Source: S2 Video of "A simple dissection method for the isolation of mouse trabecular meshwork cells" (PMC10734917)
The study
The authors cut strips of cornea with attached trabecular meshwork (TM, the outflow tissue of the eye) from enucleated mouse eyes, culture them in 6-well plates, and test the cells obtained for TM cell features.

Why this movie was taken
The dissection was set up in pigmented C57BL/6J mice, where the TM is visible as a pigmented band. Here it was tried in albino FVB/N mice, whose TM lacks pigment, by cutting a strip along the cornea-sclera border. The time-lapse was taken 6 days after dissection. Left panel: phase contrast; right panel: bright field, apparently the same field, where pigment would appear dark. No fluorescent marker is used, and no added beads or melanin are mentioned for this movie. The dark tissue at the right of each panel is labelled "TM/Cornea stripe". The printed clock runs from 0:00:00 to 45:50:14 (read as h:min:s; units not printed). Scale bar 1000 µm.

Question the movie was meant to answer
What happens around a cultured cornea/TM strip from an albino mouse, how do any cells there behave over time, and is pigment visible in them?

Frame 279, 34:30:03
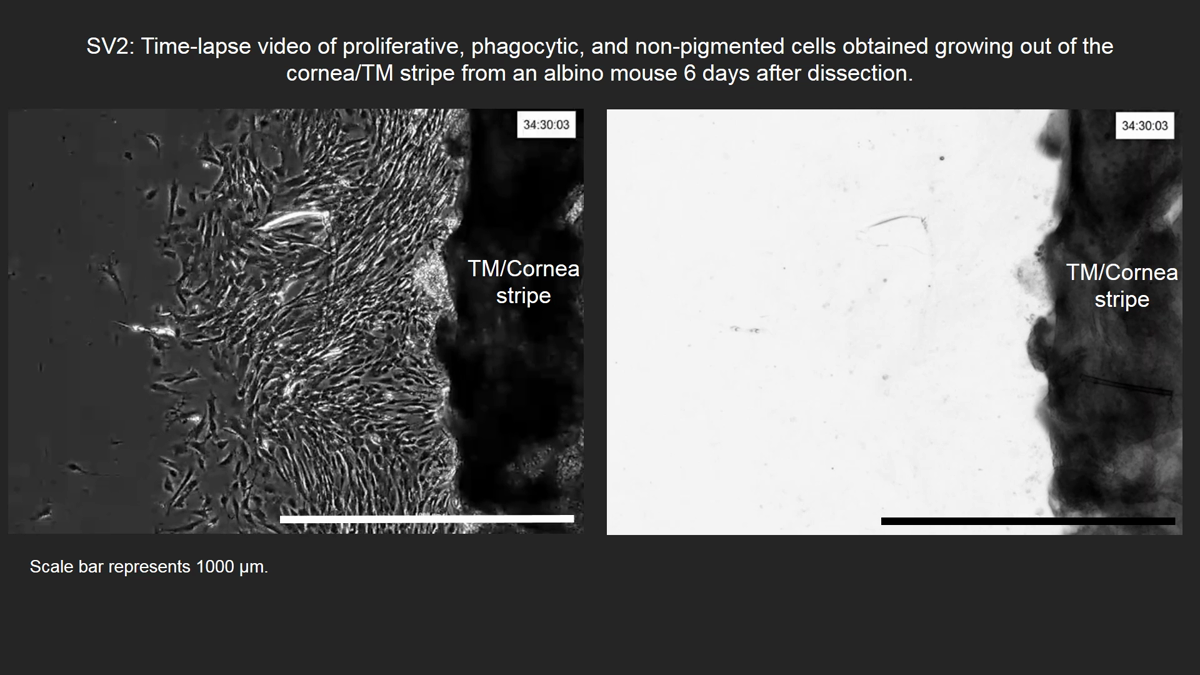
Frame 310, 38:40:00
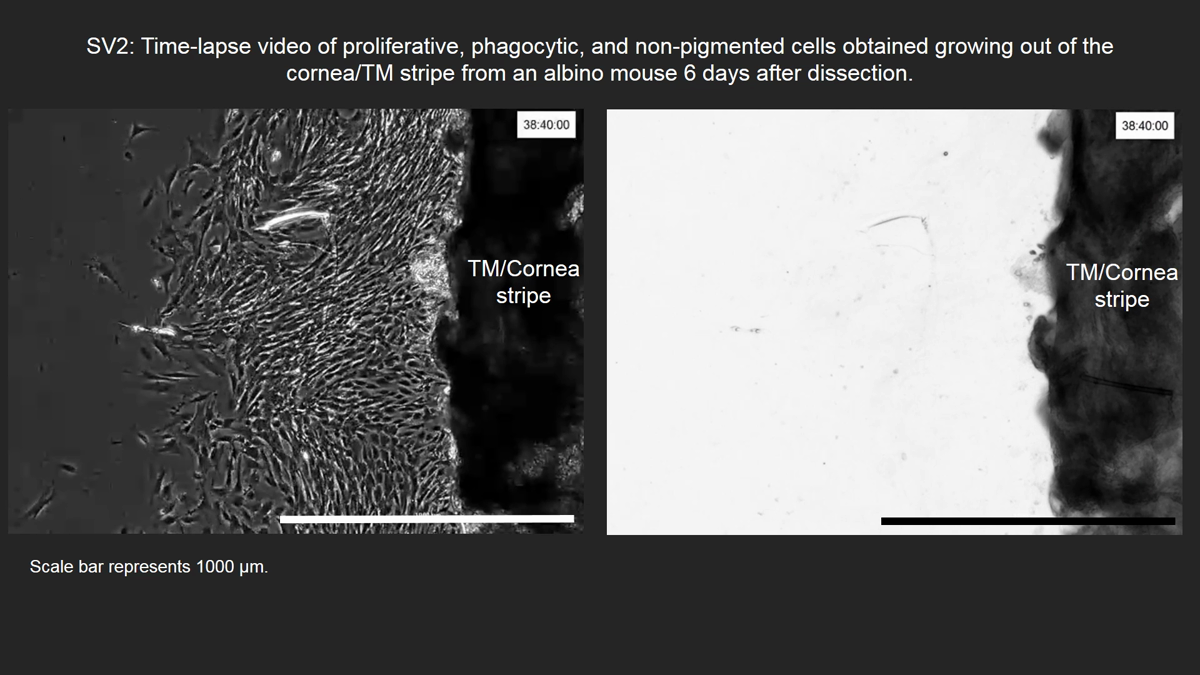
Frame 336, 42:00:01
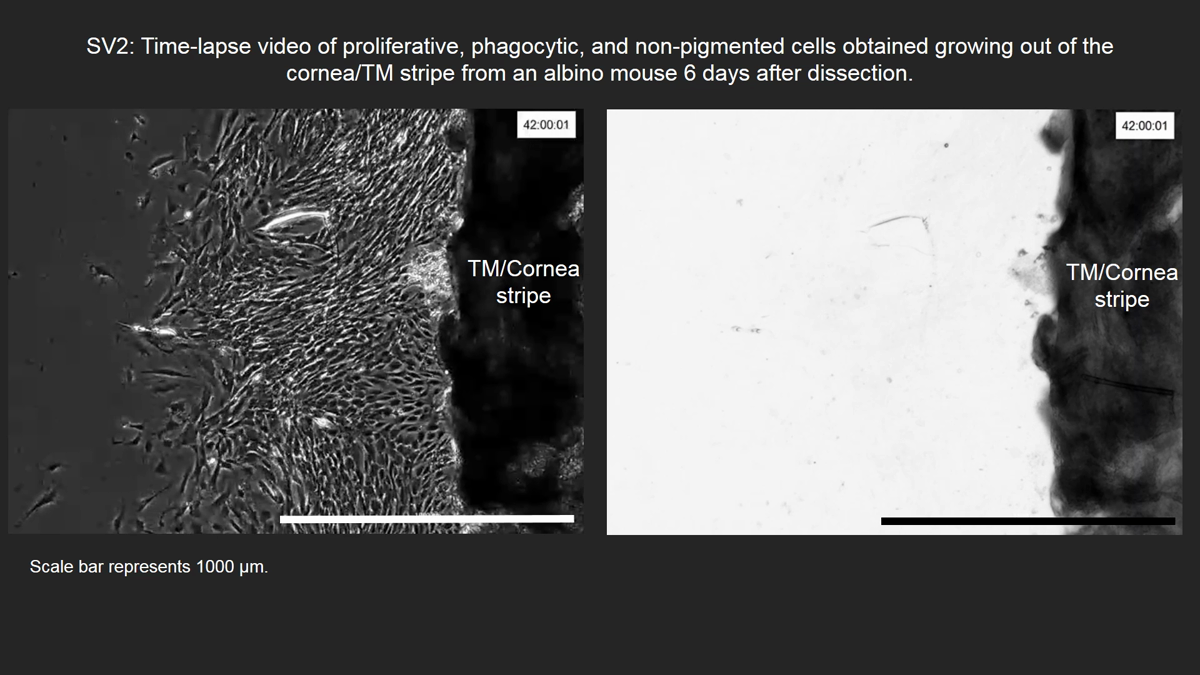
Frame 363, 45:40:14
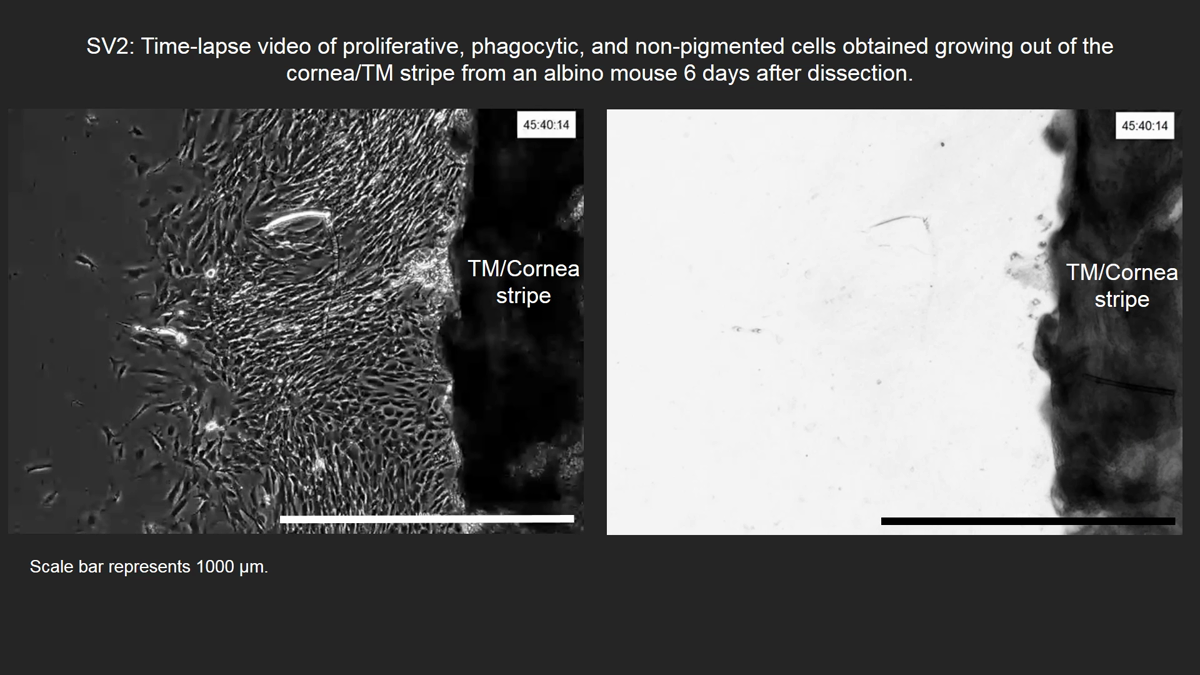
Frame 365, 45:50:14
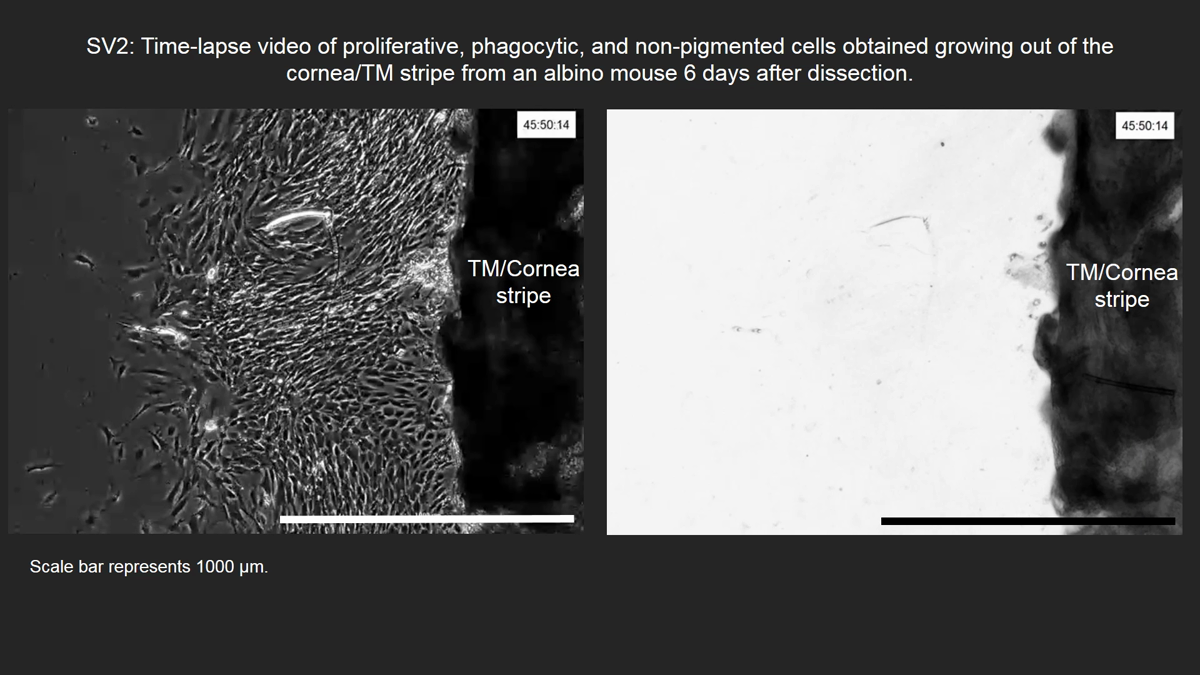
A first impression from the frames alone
A zone of short, polygonal, mesh-like cells emerges beside one strip segment while the upper segment keeps long spindle cells. Frames: from about 37:30 the cells along the lower strip edge become short and closely packed, with a net-like outline. The zone broadens until 45:50. Cells beside the upper strip, also crowded, stay long and parallel, so density alone may not explain the difference. Knowledge: human TM explants are reported to release cobblestone-like as well as spindle cells, and a cornea/TM strip can also carry corneal endothelium or epithelium. Inference: either a second cell population leaves this segment late, or spindle cells change shape locally. This bears directly on the purity of the isolated cells.

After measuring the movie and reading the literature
Flat, mesh-like cell patch beside one strip segment
In one culture of a mouse eye-tissue strip, crowded cells beside one stretch gradually take on a flat, net-like look over about a day while cells a few hundred micrometres away become longer and thinner, but what the flat cells are and which cells they came from could not be established.

What could not be settled comes first. To know whether the flat cells arose from spindle cells, single cells must be followed back. Of 34 bodies tracked from the last frame, 24 still sit on a cell at frame 347 and 17 at 329, against about 7 by chance, but only 8 at 297 against 6.7 by chance. Lineage is therefore unknown. Cell type cannot be read from this movie, and the only other movie never becomes confluent. This is one strip and one patch.

What is seen: beside the lower strip segment the crowded sheet turns into a low-contrast net of short, dark bodies, while beside the upper segment cells are long, bright and parallel. The change is gradual. The bright halo in the patch falls from 0.106 to 0.036 after frame 200 while the upper segment rises from 0.122 to 0.188, with the half-way point near frames 270-280. The first reader's start at frame 302 is late. The patch's cells are also hardly rounder than at the start: length/width is 2.25 at frames 100-130 and 2.26 at the end, against 2.17 to 3.16 in the upper segment. Most of the shape difference comes from the upper cells elongating.

Did a separate sheet enter from the strip late? Low halo is first sustained in the middle of the patch, at frame 278, and reaches the strip side only at 295-312 and the outer side at 318-356. An entering front should start at the edge. Following sheet positions, halo falls in 6 of 6 zone columns. Against this, 2 of 6 upper columns also fall, zone columns begin on the bright rim, and 25 of 63 grid points lie at the rim at frame 201, so earlier outflow does feed the patch. I infer, at about 60%, that the patch changed largely in place. Whether density, tension or an early-released different cell type causes it is untested. Spacing-matched shapes differ at two of three thresholds in most bins, which weakly opposes density alone.

The paper reports both ingredients: cobblestone TM cells at density, hexagonal at confluence, and bead-negative contaminating cells near strips left too long. Fig 5 shows the albino culture only at day 5 and after passage. The closest sequence elsewhere is human endothelial rims with TM attached, where late cells go from fibroblast-like to hexagonal (PMC10171599). What remains new is small: the timing and side-by-side development in one albino culture. Beads plus marker staining across the boundary, then sparse replating, would decide.

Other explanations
1. A second population enters late (after ~frame 250) from this segment: ~20%. FOR: local; outward flow; S1 Fig shows a tight bead-negative layer near a strip left too long. AGAINST: low halo does not begin at the strip edge; single-cell identity cannot be tested that far back. 
2. A different cell type (for example corneal endothelium or transition zone) that left EARLY and becomes recognisable at confluence: compatible with the kept claim, about half of it; no marker, not testable here. 
3. TM cells of one kind settling at density alone: ~10%. FOR: the paper's cobblestone-at-density statement; detected density is higher in the zone (6.0 v 4.1). AGAINST: spacing-matched ratios still differ at the default and strict thresholds in most bins, weakly, because spacing depends on segmentation. 
4. The upper segment is the unusual one (piled up, aligned or under tension): contributes; supported by its rise in both length/width and halo; no depth information. 
5. Local focus tilt or shading: ~10%. AGAINST: opposite trends at the same edge, sharp outlines in the zone. Not excluded, since halo is an optical measure and shape in the zone barely changed.

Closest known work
Nearest: PMC10734917 (source, opened): reports cobblestone TM cells at density and contaminating bead-negative cells in the same system. Left as new: only that the two textures develop side by side in one albino culture within 46 h, with timing. 
PMC10171599 (opened in passages): human corneal endothelial rims with TM attached; late cells first fibroblast-like, then a hexagonal monolayer; origin left open. Differs: human, gel, 3-5 weeks. 
PMC6667097 (opened in passages): human TM explants release cobblestone and spindle cells, spindle later dominates. Differs: human, opposite order, no segment-resolved time course in the passages read. 
Seen as search openings only, not opened: PMC5774048, PMC3581499, PMC3263628, PMC6829622.

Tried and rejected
Single-cell back-tracking: rejected before about frame 297 because it is at chance (8/34 v 6.7); my earlier use of it to argue that the cells were already outside the strip is withdrawn as lineage evidence. The earlier 'no front seen' was by eye; now measured. First shape run with loose boxes kept only as a guide. A check returned nothing, rerun as; a check failed while drawing, rerun as a check. Synthetic ratio 4 merged. A round bright cell at 334 that breaks up by 336 could be division or death; not used.

